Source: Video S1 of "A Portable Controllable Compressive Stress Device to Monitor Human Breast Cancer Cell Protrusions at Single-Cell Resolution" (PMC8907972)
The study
The authors sandwich human breast cancer cells between transparent agarose gel layers. The weight of the upper gel or gels presses on the cells, and live cells are filmed to see how compression affects membrane protrusions, shape and migration on a surface that offers little adhesion.

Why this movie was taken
It is the live-imaging example of the compressed condition. An MDA-MB-231 cell (a highly invasive line) expresses actin-GFP (green, reports actin) from a baculovirus vector. It lies on low-adhesive agarose under a compression of 0.24 mmHg, the highest used. Cells were left for 60 min in the incubator before filming. Single panel, epifluorescence, x20 objective, 1 frame per min for about 1 h. The printed clock runs from 01:00 to 01:59, read here as h:min; it probably includes the 60 min wait, but this is not stated. Scale bar 25 µm.

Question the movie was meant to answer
What membrane protrusions, if any, does the compressed cell make, and how do its shape and actin distribution behave over time?

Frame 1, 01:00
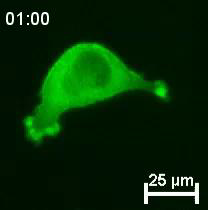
This is a single MDA-MB-231 cell pressed between agarose layers, and it is already polarised, with two actin-tipped protrusions at opposite ends of its body. Actin cycles between soluble monomers and filaments. Filaments growing against the membrane, in many cells through Arp2/3 branching, push out lamellipodia and ruffles, while myosin II contracts the cortex and can drive pressure-filled blebs. Agarose gives integrins little to hold, so a cell without load would be expected to stay fairly round. The experiment asks whether confinement changes which protrusions form and whether they produce movement.

Actin-GFP labels monomers as well as filaments, so the glow of the cell body partly reflects its thickness. The nucleus shows as a dimmer oval because it holds less actin. The protrusions are more telling: the broad one carries bright clumps along its outer rim, and the slender one ends in a bright knob beyond a dim neck. Actin enriched at such thin ends probably marks local assembly or folded ruffles rather than fresh blebs, which typically start with little actin. The smooth, concave edge between the two ends suggests a cortex under tension, perhaps held by weak contacts or friction at the tips. One frame cannot show whether either end is advancing or retracting.

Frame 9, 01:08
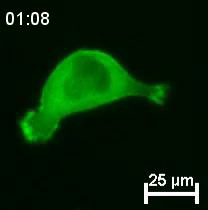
The cell is remodelling actin at both ends without yet travelling. In the broad protrusion, the separate clumps merge over about four minutes into a nearly continuous rim. Actin then thins on the side facing the concave edge and concentrates on the outer side, where the margin advances about 2 µm. This local gain and loss fits actin turnover in a ruffling lamellipodium, with assembly probably shifting toward the outer flank; no rounded, actin-poor bleb appears. The compact knob of the slender protrusion opens into a small forked fan on a thicker neck, with little forward gain, so it probably unfolded or spread. Some dimming is shared by the whole cell and may be bleaching.

Meanwhile the body and nucleus shift about 3 µm toward the line joining the two tips, while the broad tip does not follow. Drift alone would move everything equally, so cortical tension is probably pulling the body between ends that have some grip, by weak adhesion or friction against the agarose.

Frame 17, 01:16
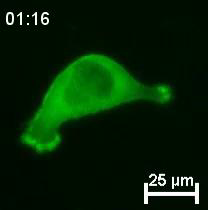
The broad protrusion changes direction by rebuilding its actin-rich front, so the earlier bias toward the outer flank was temporary. Within about a minute actin returns to the corner nearest the concave edge, and by 01:11 it forms a band across the far end. The outer flank then loses its band over about five minutes and draws in, smoothing the notch where it met the body. The new front advances roughly 5 µm, about 0.6 µm/min, with actin along its rim throughout. That supports a polymerisation-driven lamellipodium or ruffle over a bleb. Signalling that activates Arp2/3 has probably moved along the membrane, but actin-GFP cannot show this.

The slender end folds its fork back into a rounded, actin-rich knob about 2 µm farther out, so it is still active. The body and nucleus shift almost 3 µm in roughly the broad front's direction, while the slender end moves less than 1 µm that way. Pulling by that front is therefore plausible. In the wider recording of the same field (Video S4), a speck stays still and a neighbouring cell does not move along with this one, so drift is an unlikely cause. The cell remains bipolar, with no single leading end.

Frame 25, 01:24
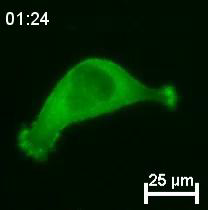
The cell now extends both ends at once, so it lengthens by roughly 4 µm tip to tip rather than committing to one front. In the broad protrusion, actin first joins into a smooth, cup-shaped rim by about 01:19. It then strengthens on the outer flank, so the earlier loss there was also temporary. By 01:23 the rim has broken into small specks. The far end has still gained about 3 µm, while the corner nearest the concave edge flattens and draws in. The specks are probably small ruffles or remnants of a disassembling network; actin-GFP cannot separate these.

The slender end alternates between knob and fork, then spreads into an actin-rich crossbar about 3 µm farther out, on a still narrow neck. Actin at both advancing tips again favours polymerisation over blebbing.

The body and nucleus shift about 2 µm toward the concave side, and both tips shift by about the same amount. The body therefore gains nothing on the line between its tips, so this step is sideways displacement of the whole cell rather than a body being pulled in between held ends. The cell is stretching along its axis while it moves slowly across it, by a mechanism that actin-GFP does not show.

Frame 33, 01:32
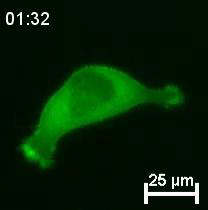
The broad protrusion briefly splits its front in two and then rejoins it. At 01:25 a narrow lobe projects about 3 µm from the corner nearest the concave edge, with a deep cleft between it and the outer lobe. By 01:28 actin has filled the cleft, and over the next minute the outer lobe withdraws about 2 µm. The narrow lobe holds actin as soon as it is seen and persists until it merges. In other cells blebs expand in 10–30 s and retract within 1–2 min (PMC4632591), so a local actin-driven protrusion fits better, but one frame per minute cannot exclude a bleb-like start.

After this the far end nearly stalls, and by 01:31 the scattered specks give way to a dense actin patch at the outer corner. This could be a folded ruffle, a network being drawn together, or a new site of assembly. The slender end gains about 2–3 µm as its crossbar opens into a rounded fan with actin along its rim.

The body and nucleus move almost 3 µm toward the concave side, and the line between the tips moves about 2 µm the same way, mostly at the broad end. Overall length rises about 2 µm. Most of the body's shift is thus shared with the cell, and only a small part could be tightening between the ends. The convex side develops a shallow dip beside the nucleus, perhaps where the cortex tightens around this bulky organelle.

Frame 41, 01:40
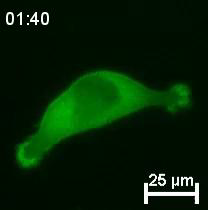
The cell narrows its broad protrusion and turns it outward, so both ends now point away from each other along one axis, and it makes its largest gain in length so far, about 7 µm in eight minutes. The corner nearest the concave edge first loses actin, by about 01:35, and then withdraws, mostly around 01:36–01:37. Only afterwards does the outer margin advance about 2 µm, carrying actin along its edge. This order suggests network disassembly or weakened grip at one corner, with assembly continuing at the other. The dense outer patch has spread into a smooth, cup-shaped rim, so it probably helped seed this new front.

The slender end gains about 3 µm, mostly by 01:35, then holds nearly still while its actin-rich head forks and rounds up wider.

The body and nucleus move 2–3 µm toward the concave side, about twice as far as the line between the tips. The body therefore closes roughly 1 µm on that line as the cell lengthens and its concave edge straightens, as expected under tension, while the rest is sideways displacement of the whole cell. No actin-poor bleb appears, and neither end has taken over as the front.

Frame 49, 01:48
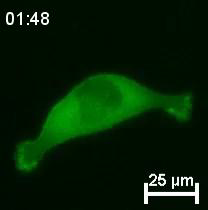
The cell stops lengthening overall, although both ends keep rebuilding their actin. Tip-to-tip length creeps up by about 2 µm to 01:45 and then falls back, because the slender end makes an advance that it does not keep. Its convex-side corner reaches about 2–3 µm forward as a thin, actin-edged front by 01:45, then returns by 01:48. Meanwhile the head turns toward the concave side: its opposite lobe withdraws about 5 µm as the concave-side corner advances about 6 µm with actin along it, making a triangular fan. Local assembly and disassembly probably steer this tip without net forward gain.

In the broad protrusion, actin concentrates at the far end by about 01:43, then spreads back along the outer side, where the margin draws in slightly and recovers. By 01:48 the rim is dimmer and speckled, but the far edge has gained 1–2 µm. Its neck narrows by about a quarter, leaving a squared head; cortical contraction or stretching could do this.

The body and nucleus shift almost 2 µm toward the concave side and slightly toward the slender end. The slender head moves sideways nearly 5 µm, so the line between the tips moves farther than the body. The slender end is now leading this sideways step, and the body does not close on the line between the tips. No actin-poor bleb appears.

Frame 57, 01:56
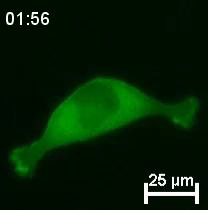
The cell resumes lengthening, so the earlier halt was only a pause: its ends move apart by about 4 µm, mostly after 01:53, as both reorganise their actin. At the slender end, actin leaves the concave-side flank and gathers into a front crossbar by about 01:51, but the tip gains most of its 2–3 µm after 01:53, when this bar opens into a dimmer fan. Probably, actin assembled in the bar is then spread into a thinner sheet, while its neck narrows slightly as if stretched.

The broad protrusion's outer corner advances about 2 µm unevenly, while actin fades from the corner nearest the concave edge after 01:50. Its neck thins further, and its squared head splits into two lobes. By 01:56 actin is concentrated in both lobes, suggesting assembly at competing sites with a weaker or retracting margin between them.

The body shifts almost 2 µm toward the concave side, matched by the line between the tips, and the nucleus loses its slight shift toward the slender end. The cell as a whole is therefore still moving sideways while it stretches, and nothing in this interval requires the body to be pulled in between its ends. No actin-poor bleb appears.

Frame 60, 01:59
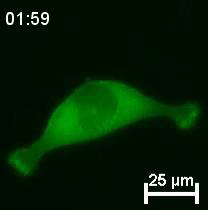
Both ends end the hour still rebuilding actin, with only slight lengthening of the cell, about 1 µm. In the broad protrusion, the two lobes join as actin fills the cleft between them, leaving one nearly straight, speckled front by 01:59. The competing sites I proposed have therefore merged rather than one winning. The slender fan holds its shape until 01:57, then compacts: its convex-side corner withdraws about 3 µm and actin leaves the concave-side flank to brighten the front rim. The network is probably folding or contracting there, with assembly continuing at the front.

The convex and concave edges of the body both move 1 µm or less toward the concave side, so the body keeps its width and the slow sideways movement continues. A faint bump about 1 µm across sits on the convex edge beside the nucleus in the last frame only, too small and brief to identify.

Over the hour, this compressed cell makes actin-rich, lamellipodium- or ruffle-like protrusions at both ends, with no obvious blebs at this resolution. It stretches and straightens without migrating toward either end, but its nucleus moves about 16 µm across the long axis. The paper's uncompressed cell (Video S2) stays round with blunt, shifting protrusions. That contrast fits an effect of compression, although one cell in each condition cannot prove it.

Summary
Actin polymerisation probably extends this cell at both ends while the whole cell moves slowly sideways. At 01:00 the broad and slender protrusions already carried actin at their margins. The broad one repeatedly rebuilt its front: actin shifted between corners from 01:00 to 01:16, the front split and rejoined at 01:25–01:28, gathered a dense patch by 01:31, turned outward by 01:40, split into two lobes by 01:56 and rejoined by 01:59. The slender knob alternated with forks, then opened into a fan. Tip-to-tip length grew from roughly 70 to 93 µm, fastest from 01:32 to 01:40, with a pause around 01:41–01:53.

The nucleus moved about 16 µm toward the concave side, and the line between the tips moved roughly 14 µm the same way. The body closed only 2–3 µm on that line, nearly all of it by 01:08, so tension between the ends explains a small part of its shift. In the wider recording of the same field (Video S4), a speck stays still and a neighbouring cell does not move along, so stage or bulk gel drift is unlikely. The rest is most simply read as slow migration across the long axis.

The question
The movie answers this largely for one cell. It shows clearly that this compressed cell makes actin-rich, lamellipodium- or ruffle-like protrusions at both ends, with no obvious blebs (01:00, 01:16, 01:32, 01:48). Blebs can expand in 10–30 s and retract within 1–2 min (PMC4632591), so brief ones could be missed at one frame per minute. The cell lengthens by about a third and its actin moves within each margin (01:16 versus 01:59). Overall dimming limits comparison of actin amounts over time. Neither end wins during the hour. The paper's uncompressed cell (Video S2) stays round, about 20 µm across, with blunt protrusions that move around its edge, so the contrast fits a switch under load. Gentle compression also reduces blebbing of this cell line in another device (PMC9016622). One cell per condition, without an adhesion or myosin marker, still cannot prove the cause.

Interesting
First, the nucleus moves fairly steadily, near 0.3 µm/min, roughly across the long axis, and stays by the convex, trailing edge. The broad tip makes most of its own sideways shift before 01:32, whereas the slender tip makes most of its shift afterwards. This suggests stepwise migration with alternating tips. Confidence is moderate that the movement is real, low for how it is driven. Beads in both gels and traction imaging would test it.

Second, the two ends become alike. The slender head widens from about 7 to 10–12 µm while the broad protrusion's neck thins by about half. The balance does not last: in Video S4 the slender end withdraws into the body about a quarter of an hour after this movie ends, while the broad end remains. The ends may compete for limited membrane or actin, with one finally losing grip. The shape changes are fairly certain, the cause speculative. Rac and membrane-tension sensors, or laser-cutting one neck, would test it.

Third, actin at the broad front leaves and returns to the same corners within minutes, possibly through excitable assembly. Confidence is low to moderate. Faster LifeAct imaging with Arp2/3 inhibition could distinguish travelling assembly from folding.

